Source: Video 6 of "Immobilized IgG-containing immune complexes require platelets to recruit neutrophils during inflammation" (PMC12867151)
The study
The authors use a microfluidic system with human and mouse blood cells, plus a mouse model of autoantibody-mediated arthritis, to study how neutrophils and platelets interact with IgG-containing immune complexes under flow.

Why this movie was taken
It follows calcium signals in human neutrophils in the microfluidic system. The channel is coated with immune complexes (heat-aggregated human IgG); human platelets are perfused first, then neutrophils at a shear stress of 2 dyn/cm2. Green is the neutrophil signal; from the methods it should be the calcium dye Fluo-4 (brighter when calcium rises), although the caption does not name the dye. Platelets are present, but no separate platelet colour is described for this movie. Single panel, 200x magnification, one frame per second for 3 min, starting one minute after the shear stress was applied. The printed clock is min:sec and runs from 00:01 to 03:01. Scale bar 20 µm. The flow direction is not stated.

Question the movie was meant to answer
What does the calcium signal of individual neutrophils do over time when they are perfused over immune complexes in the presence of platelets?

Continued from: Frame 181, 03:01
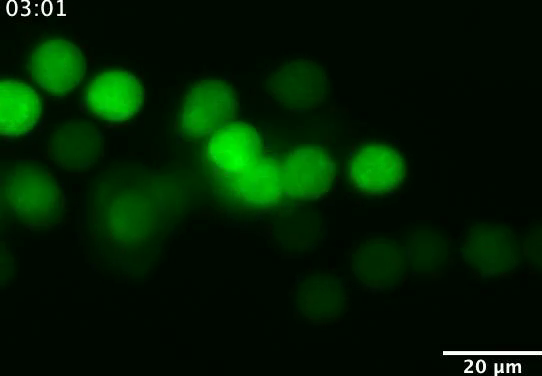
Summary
Neutrophils sense clustered IgG through Fcγ receptors: in other work FcγRIIa drives IP3-dependent calcium release and FcγRIIIb drives calcium entry (PMC8155622). Platelet P-selectin can add both tethering and its own calcium signal (PMC5291781). At 00:01 one round neutrophil is already bright. It stays attached, fades to a low by 00:23–00:27, recovers by 00:38 and holds a plateau until about 01:12. It then declines to 01:35 and rises a third time to near saturation by 01:57, before fading from 02:07. Other retained cells rise on their own schedules: the upstream cell by 00:57 and again by 01:33, and the downstream cell at 01:07–01:09, 01:59, 02:15–02:19 and 02:41. The first cell's dim neighbour rises from about 02:01, peaks near 02:20, falls by 02:33–02:37 and returns to saturation by 02:42–02:44. Another upstream cell fires at 02:22–02:23, fades, then restarts by 02:47. Meanwhile waves of mostly dim neutrophils roll, pause and leave, especially at 01:18–01:22 and 01:45–01:47. The upstream cell starts to spread while bright and goes on spreading as its signal declines. At 03:01 bright and dim cells still share the surface.

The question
Retained neutrophils show prolonged or repeated calcium rises that are not synchronised, whereas many rolling or briefly held cells stay dim. The first cell rises again twice after its initial fall; its neighbour stays dim for about 75 s, then pulses twice; the downstream cell pulses several times. These returns argue against bleaching, as does the slow fade of a non-responding companion cell, which loses less than a fifth in 50 s. The movie answers the question well for time courses, but saturation hides small oscillations, the presumed Fluo-4 is not ratiometric, overlapping cells add light, and cells entering the view have unknown histories. The authors' companion movies on immune complexes show nearly all neutrophils streaking past without platelets and dozens settling with them, so platelets matter for capture. They do not show calcium second by second, and there is no IgG-free movie, so the platelets' and immune complexes' shares of the calcium signal stay open.

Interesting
First, several cells wait a similar time between slowing on the surface and their first clear rise: about 40–60 s in the upstream and downstream cells, 75 s in the first cell's neighbour, and about 60 s in the lateral and slow upstream cells that fire at 02:15–02:23. Neutrophils on P-selectin alone at this same shear wait about 75 s (PMC5291781), so platelet P-selectin could set this delay as well as Fcγ receptors. I am fairly sure of the delays, though one slow dim cell shows no rise in over 70 s. P-selectin or Fcγ receptor blockade, timing each cell from capture, would test it.

Second, shape and calcium are only loosely tied. The upstream cell becomes angular by 00:38, before its rise, and a dim cell far downstream turns angular after 02:36 with no rise. The upstream cell's footprint grows from about 145 to 190 µm² around its second rise (01:16–01:38) and reaches about 300 µm² by 02:55 as it dims. Thinning adds to that dimming, but its summed signal roughly halves between 01:38 and 01:57 at constant footprint, so calcium probably falls too. A ratiometric dye with a membrane marker, with and without calcium chelation, would test this.

Third, a slow cell beside the pair draws out a knobbed upstream strand by 02:23 yet stays dim, and another upstream cell carries a faint tail for 20 s or more before firing at 02:28. Tether load may therefore not be enough to trigger calcium promptly. I am fairly sure of the tails, less of their anchors. Labelled platelets, receptor blockade and stepped shear would test it. The touching pair look out of phase after 02:01, but this rests on about one cycle and is absent earlier, so I have low confidence in any coupling.

